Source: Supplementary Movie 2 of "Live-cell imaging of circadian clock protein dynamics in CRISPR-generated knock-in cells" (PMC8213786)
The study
The authors use CRISPR/Cas9 to put fluorescent tags on the circadian clock proteins PER2 and CRY1 at their own genomic loci in human cell lines, then follow the endogenously expressed fusion proteins in single living cells.

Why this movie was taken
It is part of the basic description of the single knock-in cells. It follows a single U-2 OS (human osteosarcoma) cell in which one CRY1 allele carries a C-terminal mScarlet-I tag; the view is cropped around the nucleus. Red is the mScarlet-I channel and reports the CRY1 fusion protein; there is one panel and no second marker. Clocks were synchronised with 1 µM dexamethasone for 30 min and then washed. Widefield live imaging at 37 °C, one frame per hour; the printed clock gives hours after synchronisation, from 2 h to 72 h. No scale bar is visible in the frames supplied.

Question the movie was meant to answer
Where in the cell is the CRY1 signal, and does its location or intensity change over three days after synchronisation?

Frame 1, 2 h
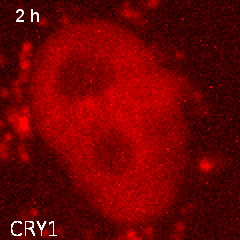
The human circadian clock is a delayed feedback loop that runs inside single cells. From other work, CLOCK:BMAL1 switches on the PER and CRY genes, and the PER and CRY proteins enter the nucleus and shut that activator down. Repression lifts as they are degraded, CRY1 largely through the ubiquitin ligase FBXL3. CRY1 is the strong, late-acting repressor and can hold CLOCK:BMAL1 silent on DNA. Here one CRY1 allele carries mScarlet-I, so the signal follows protein made under the gene's own control, and its level reflects synthesis minus degradation. Dexamethasone acts through the glucocorticoid receptor, known to induce PER genes, and resets the clock's phase; the movie asks how CRY1's place and amount then change over three days.

At 2 h this cell already holds CRY1 in its nucleus: the fusion fills the nucleoplasm diffusely, well above the surrounding cytoplasm, and is depleted from two large rounded regions that are almost certainly nucleoli. Much of this pool was probably made before the reset. The bright cytoplasmic granules clustered beside the nucleus are probably lysosomes, either autofluorescent or holding degradation-resistant mScarlet-I; without an untagged control they should not be read as functional CRY1. One frame cannot tell whether CRY1 is rising or falling.

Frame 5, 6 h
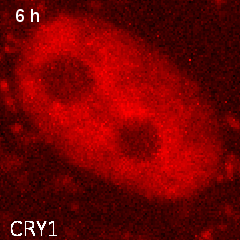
The cell is now adding CRY1 to its nucleus faster than it removes it. The nucleoplasmic signal stays level or dips slightly through 3 and 4 h, then climbs at 5 h and more clearly at 6 h. The cytoplasm and the two nucleoli do not brighten with it, which argues against a simple change in illumination. Since no cytoplasmic pool builds up, newly made CRY1 is probably imported within much less than an hour, and the rate of synthesis or degradation rather than entry would then set the nuclear level. The slow start fits the time needed for transcription, translation and mScarlet-I maturation, though slower FBXL3-driven turnover would look the same.

The nucleus also turns and becomes longer and narrower as the cell moves or changes shape. If it thickened, or came into better focus, widefield imaging would exaggerate the rise. The cytoplasmic granules rearrange from hour to hour, as mobile lysosomes would, with no relation to nuclear CRY1.

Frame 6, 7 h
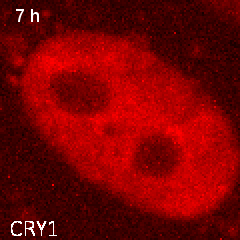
The cell holds its enlarged CRY1 pool in the nucleus and perhaps still adds to it. The nucleoplasm is at most slightly brighter than at 6 h, and the signal is more even, now reaching strongly into the end beyond the second nucleolus. Much of the local gain there comes from the nucleus shifting and that end broadening, so one hour cannot separate slow net synthesis from a change in shape or focus.

CRY1 remains diffuse and still leaves the cytoplasm nearly empty, so import continues to keep pace with production. Both nucleoli stay depleted, and a small third CRY1-poor spot is now visible between them, probably a minor nucleolus or another nuclear body brought into focus. The sharper nuclear edge supports a focus change too. Fewer cytoplasmic granules are in view, with no matching change in nuclear CRY1, which again suggests they are a separate pool.

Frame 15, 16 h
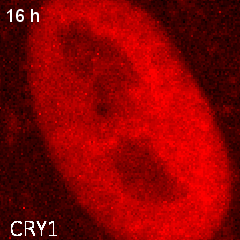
The cell builds a larger nuclear CRY1 pool over these nine hours, although its concentration dips on the way. Nucleoplasmic signal is held through 10 h, weakens at 11 to 12 h, recovers by 14 h and is clearly stronger at 16 h, mainly along one flank. The dip comes while the nucleus lengthens and broadens by about a fifth, until it outgrows the view, and the summed signal in view barely changes; dilution or flattening therefore explains it better than a burst of degradation. From 13 h the summed signal climbs again, so synthesis probably exceeds degradation. Interphase growth or cell spreading could enlarge the nucleus. A mobile protein would not be expected to hold such a broad gradient, so the bright flank is probably thicker or tilted nucleus.

CRY1 stays nuclear and the cytoplasm nearly empty. Both nucleoli turn from compact to elongated and irregular from about 12 h, the first becoming lobed toward the small third body, perhaps through nucleolar coalescence. That third body shows a single bright grain at 8, 11, 13 and 15 h, with a CRY1-poor surround at 13 h, and looks empty at 9, 10 and 16 h. One guess is a pocket of the nuclear envelope holding a cytoplasmic granule that moves in and out of focus, rather than a minor nucleolus; a CRY1 focus is not excluded.

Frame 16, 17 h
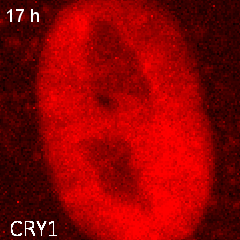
The cell concentrates its CRY1 into a slightly more compact nucleus this hour, with little sign of more protein. The flank that was weaker at 16 h brightens along its length and the end beyond the second nucleolus becomes the strongest region, but the nucleus also turns and covers about 5% less area. Average nuclear signal rises by about 7% while the summed signal in view hardly changes. Thickening therefore explains most of the gain, and further net synthesis would be small. The nucleus runs beyond the view and its brightest areas reach the display limit, so a modest increase could be hidden. The cytoplasm stays as dim as before.

Part of the previously bright flank, beside the first nucleolus, dims within the same hour. A pattern that shifts as the nucleus turns supports thickness or tilt over CRY1 bound at one site.

Both nucleoli stay CRY1-poor. The small third body is now a distinct spot, separate from the first nucleolus, which weakens the earlier suggestion of coalescence. It is darker than either nucleolus and nearer the cytoplasmic level, which fits a pocket of cytoplasm at least as well as a nucleolus.

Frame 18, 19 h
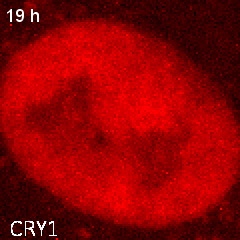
CRY1 accumulation now levels off, with no clear net gain over these two hours. The nucleoplasm stays strong at 18 h, but by 19 h its brightest regions are weaker and the signal is more even. The nucleus also turns and broadens. Flattening would spread the same CRY1 over a larger area and shorten the light path, and the summed nuclear signal changes by only a few percent, so this modest dimming need not mean that FBXL3-driven degradation has overtaken synthesis. The cytoplasm stays dim, which argues against substantial export.

The bright flank switches sides between 17 and 18 h, then largely evens out, as thickness or tilt would. The small CRY1-poor body sits beside the second nucleolus at 18 h and nearer the first at 19 h, as it might if the nucleus rolled and the bodies lay at different depths, although movement of the body itself is possible. Both nucleoli remain CRY1-poor.

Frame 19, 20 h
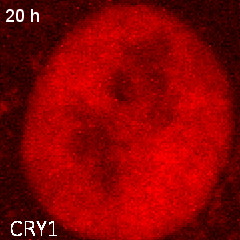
The cell keeps its large nuclear CRY1 pool roughly constant this hour, which supports the plateau suggested at 19 h. Nucleoplasmic signal is similar overall and only somewhat stronger along one flank. The cytoplasm stays dim, so there is still no sign of export, and synthesis and degradation are probably close to balanced.

The larger change is mechanical. The nucleus turns substantially, perhaps about a quarter-turn, and becomes rounder. The two nucleoli change position together, and the small CRY1-poor body still appears to lie beside the lobed first nucleolus. That makes rotation of the whole nucleus more likely than independent movement of these bodies, though hourly sampling leaves the direction and path uncertain. In other cells, dynein-driven microtubule forces and actin can turn the nucleus; which acts here is unknown.

The nucleoli remain depleted despite this turning, so their exclusion of CRY1 is not an effect of orientation. The uneven flank is again more likely thickness or tilt than new CRY1.

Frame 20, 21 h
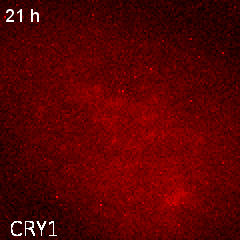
The cell has probably entered mitosis: its nuclear envelope seems to have broken down, releasing CRY1 into the whole cell. Within one hour the nuclear boundary and both nucleoli disappear, and a weak, diffuse signal replaces the strong nucleoplasmic pool. Areas that were dim cytoplasm at 20 h become brighter, so CRY1 appears to have spread out rather than simply been lost. Clock-driven degradation would more likely leave a fading nucleus with a visible edge, and CRY1 half-lives measured elsewhere are usually several hours.

Mitotic rounding would also lift the cell out of focus, so the dimming cannot be read as a fall in total CRY1. Without a DNA marker, focus loss alone remains possible; reappearance of two smaller CRY1-positive nuclei would settle it. The brighter patch is probably blurred cytoplasmic granules, but this is uncertain.

If this is division, the nuclear enlargement from 10 h probably included growth toward G2, so CRY1 accumulation then was not purely a clock effect.

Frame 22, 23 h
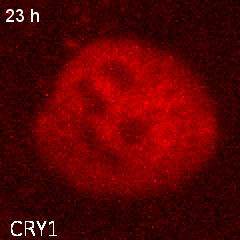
The cell has most likely divided, and this is one daughter refilling its new nucleus with CRY1. At 22 h CRY1 is back inside a bounded nucleus with CRY1-poor nucleoli and a dim cytoplasm, but that nucleus covers only about 55% of the 20 h outline and carries roughly 40 to 45% of its CRY1 signal over these two frames, as expected if two daughters shared the pool. A passing loss of focus at 21 h should have returned the same large nucleus. In mouse fibroblasts with a nuclear clock reporter, division likewise appears as a 30 to 60 min dip when the envelope breaks down (PMC4299496). No sister is in view, so it probably lies outside the crop.

The nucleoli support this reading. In place of the two large bodies present up to 20 h there is a rounded one and an irregular chain of CRY1-poor patches, an arrangement that probably formed when nucleoli were rebuilt after mitosis.

The nucleoplasm is stronger at 23 h than at 22 h although the nucleus has not shrunk. Continuing import of inherited CRY1 is the likeliest cause, with new synthesis possible, and the clearer nucleolar contrast suggests that improving focus contributes.

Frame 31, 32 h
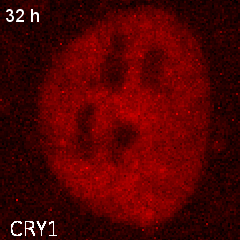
The cell lets its nuclear CRY1 concentration fall, then begins to restore it. Nucleoplasmic signal weakens from 23 to 25 h, holds to 27 h, drops further to a low near 29 h, about a quarter below 24 h, then largely recovers by 32 h. The first step is mostly dilution, since the nucleus spreads by almost a fifth from 23 to 24 h while its summed CRY1 stays level. The later fall takes the summed signal down too, and the cytoplasm stays dim, which argues against export; degradation probably outpaced synthesis before reversing. The low falls about a day after the early one near 3 to 4 h, as a circadian rhythm would predict, but one trough is weak evidence, and a division lies between them. The one-sided dimming and blurred edge at 28 h suggest that tilt or defocus deepens the dip.

Four CRY1-poor bodies, two rounded and two elongated, persist and turn together with the nucleus, so they are probably nucleoli in a stable arrangement, unlike the two large ones before 21 h. With steady nuclear enlargement, this fits a daughter cell growing through G1, though no sister is visible.

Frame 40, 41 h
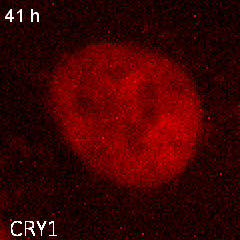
The cell rebuilds its nuclear CRY1 pool, then most likely divides again. Nucleoplasmic concentration creeps up to 35 h, but the nucleus is growing, so its summed CRY1 already rises by about a quarter. The concentration then climbs clearly from 36 to 39 h while the cytoplasm stays dim, so synthesis probably outpaces degradation. The envelope and four nucleoli are still intact at 39 h.

By 40 h the nuclear edge and nucleoli are gone, and a weaker, nearly even signal fills a much larger area, as expected when the envelope breaks down and CRY1 mixes with the cytoplasm. The total in view is unchanged, so CRY1 is redistributed rather than destroyed. A faint CRY1-poor band crosses the middle of the cell, perhaps where the chromosomes lie. By 41 h CRY1 is back in a nucleus just over half as large, with faint, rearranged nucleoli and a little under half of the earlier nuclear signal. Defocus alone would do neither, so this is probably a daughter that re-imported its inherited share within about an hour; no sister is clearly in view.

The earlier dispersal, at 21 h, came about 19 h before this one. CRY1 rose before both events, so clock rhythm and cell-cycle growth remain hard to separate.

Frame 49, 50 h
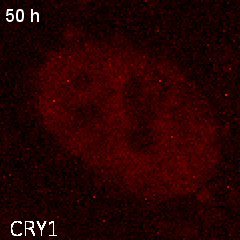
The cell now clears most of its nuclear CRY1. The signal is stronger at 42 h, probably late re-import or better focus, holds at 43 h, starts to ease by 44 h, falls clearly by 46 h, and by 50 h stands at about a third of its 42 h height above the dim cytoplasm. The nucleus broadens and lengthens by about a quarter, too little for dilution or flattening to explain so deep a loss, and summed nuclear CRY1 falls by more than half. The cytoplasm does not brighten, which argues against export, and steady hourly imaging should not cause such an abrupt bleaching drop. Degradation, probably through FBXL3, is therefore outrunning synthesis, which may be low while CRY1 still represses its own gene. The concentration halves in about 4 to 5 h, dilution included, somewhat faster than the roughly 7 h half-life of CRY1 in mouse suprachiasmatic slices (PMC12218236).

The CRY1-poor nucleoli sharpen by 42 to 44 h into a long, lobed body and smaller ones that persist. With nuclear growth, this supports a daughter cell in G1. The decline again follows a probable division, as after 23 h. However, in the paper's CRY1-mClover3 cell, nuclear CRY1 falls over nearly the same hours with no division nearby, which favours clock phase over mitosis as the trigger. The trough may not yet be reached.

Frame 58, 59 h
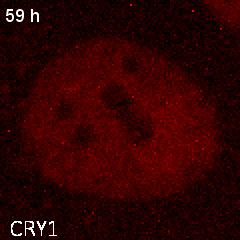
The cell passes its CRY1 trough and starts refilling the nucleus. Nucleoplasmic signal stays low from 50 to 53 h, then rises slightly at 54 to 56 h and more clearly by 58 to 59 h, still far below the level around 38 to 42 h. The nucleus broadens over the same period, so dilution cannot explain the pattern and total CRY1 probably increases. Synthesis has most likely overtaken degradation, as expected if repression of CRY1's own gene has eased. Recovery also argues against bleaching as the main cause of the earlier loss.

This low comes roughly 22 h after the one near 29 h, which strengthens the case for a circadian rhythm. No division occurs during this low and recovery, but interphase growth could still contribute. CRY1 remains nuclear and the cytoplasm dim. The long, lobed nucleolus and its smaller companions persist, their contrast returning as CRY1 rises around them. A second CRY1-positive nucleus edges into view from 57 h; whether it is the sister is unknown.

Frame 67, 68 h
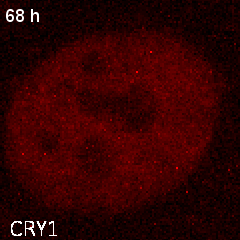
The cell completes a partial rebuilding of its CRY1 pool, then holds it close to steady, so synthesis and degradation are probably near balance. Nucleoplasmic CRY1 rises by about a quarter from 60 to 63 or 64 h, then eases by about a tenth by 68 h, staying well below its level near 38 to 42 h. The nucleus also becomes about 15% larger from 64 to 68 h while its summed CRY1 holds, so dilution or flattening is enough to explain the easing. The weak maximum comes about 21 h after the previous one.

No division is seen, although about 28 h have passed since the probable one near 40 h. CRY1 therefore recovered without mitosis, but whether a longer cell cycle lowers this peak is a guess. A neighbouring cell passes at 65 to 66 h with a stronger signal, so general bleaching is unlikely to explain the weak recovery.

The nucleus turns gradually, carrying its persistent CRY1-poor nucleoli with it, and the cytoplasm stays dim.

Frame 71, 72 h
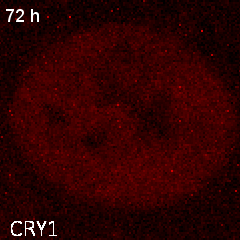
The cell appears to begin another decline in nuclear CRY1, with degradation probably starting to outpace synthesis. Nucleoplasmic signal holds at 69 h, eases by 70 to 71 h and is weakest at 72 h, though still above the dim cytoplasm. The cytoplasm does not brighten, so export is unlikely. The nucleus also turns and broadens somewhat, mostly in the last hour, so flattening, dilution or focus could account for part of the drop.

The timing fits a fall about a day after the one from 44 to 50 h, but the movie ends before a trough. Unlike the earlier falls, this one follows no recent division: the envelope and nucleoli stay intact about 32 h after the probable mitosis near 40 h. That modestly favours clock control over cell-cycle effects.

Over three days, CRY1 stays nuclear and nucleolus-depleted except around 21 and 40 h, while its level rises and falls roughly daily, with a weaker last peak.

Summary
CRY1 is a late repressor in the clock's feedback loop. From other work, it enters the nucleus, silences CLOCK:BMAL1 (PMC7064333) and is degraded, largely through FBXL3, so its level reflects synthesis minus degradation. This cell keeps tagged CRY1 diffuse in the nucleoplasm and low in the cytoplasm and nucleoli. The pool is moderate at 2 h, dips at 3–4 h and builds to a plateau at 16–20 h, with a brief dip at 11–12 h that is probably dilution as the nucleus spreads. At 21 h CRY1 disperses, and by 22 h it is back in a nucleus about half the size. It falls to a low near 29 h, rises to 39 h, disperses at 40 h and returns to a smaller nucleus at 41 h. Both dispersals are very probably mitoses. CRY1 peaks at 42–43 h, drops to a deep low at 50–53 h, partly recovers by 63–64 h and declines by 72 h. Clock control probably drives much of this, with cell growth, dilution and nuclear shape contributing.

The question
The movie answers location clearly: CRY1 is nuclear and nucleolus-depleted at high levels (17 h) and low ones (50 h, 72 h). The exceptions, 21 h and 40 h, are probably envelope breakdown, not regulated export. It answers intensity partly. CRY1 clearly changes, with highs near 17–18 h and 42–43 h and a weaker one near 63–64 h, and lows near 3–4, 29 and 50–53 h. This spacing of about 21 to 26 h suggests a roughly daily rhythm. The paper's CRY1-mClover3 cell has similar timing, with highs near 16 and 42 h and lows near 28–30 and 54 h. One cell, about three uneven cycles, two divisions and focus changes still prevent a firm period. The background also falls by more than half over the movie, as it does in the PER2-mScarlet-I movie, and the brightest areas reach the display limit at 17–18 h, so levels on different days can be compared only roughly.

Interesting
First, CRY1 disperses at mitosis and refills the nucleus within about an hour (20–22 h, 39–41 h). Each new nucleus soon holds close to half of the earlier nuclear signal, and at 40 h the total in view is unchanged, so daughters probably inherit a share of repressor; whether they also keep clock phase is a guess. I am fairly confident of both divisions, although no sister is seen. A histone marker, imaging every few minutes and a wider field would test it.

Second, CRY1 rises before both divisions and falls after them, yet its last, weaker rise and fall occur without one. In the CRY1-mClover3 cell, CRY1 falls by more than half from 16 to 26 h before its division at 27 h, and falls again from 44 to 54 h with no division. Division is therefore not needed for the fall, and the clock probably sets its timing, while the cell cycle may still shape amplitude. Confidence is moderate, from two cells; FUCCI reporters, cell-cycle arrest and CLOCK:BMAL1 loss would separate them, with a constitutive nuclear mScarlet-I as a control for bleaching and shape.

Third, the nucleoli stay CRY1-poor while nuclei are intact, but go from two large bodies to about four after 21 h, as rebuilding after mitosis could do. Exclusion is well supported, its cause is not; dense nucleolar packing could be enough. The small third body before 21 h is darker than the nucleoli and at times holds a bright grain, so it may be a cytoplasmic pocket in the nuclear envelope. A nucleolar marker, an envelope marker, confocal sections and free mScarlet-I would distinguish these.

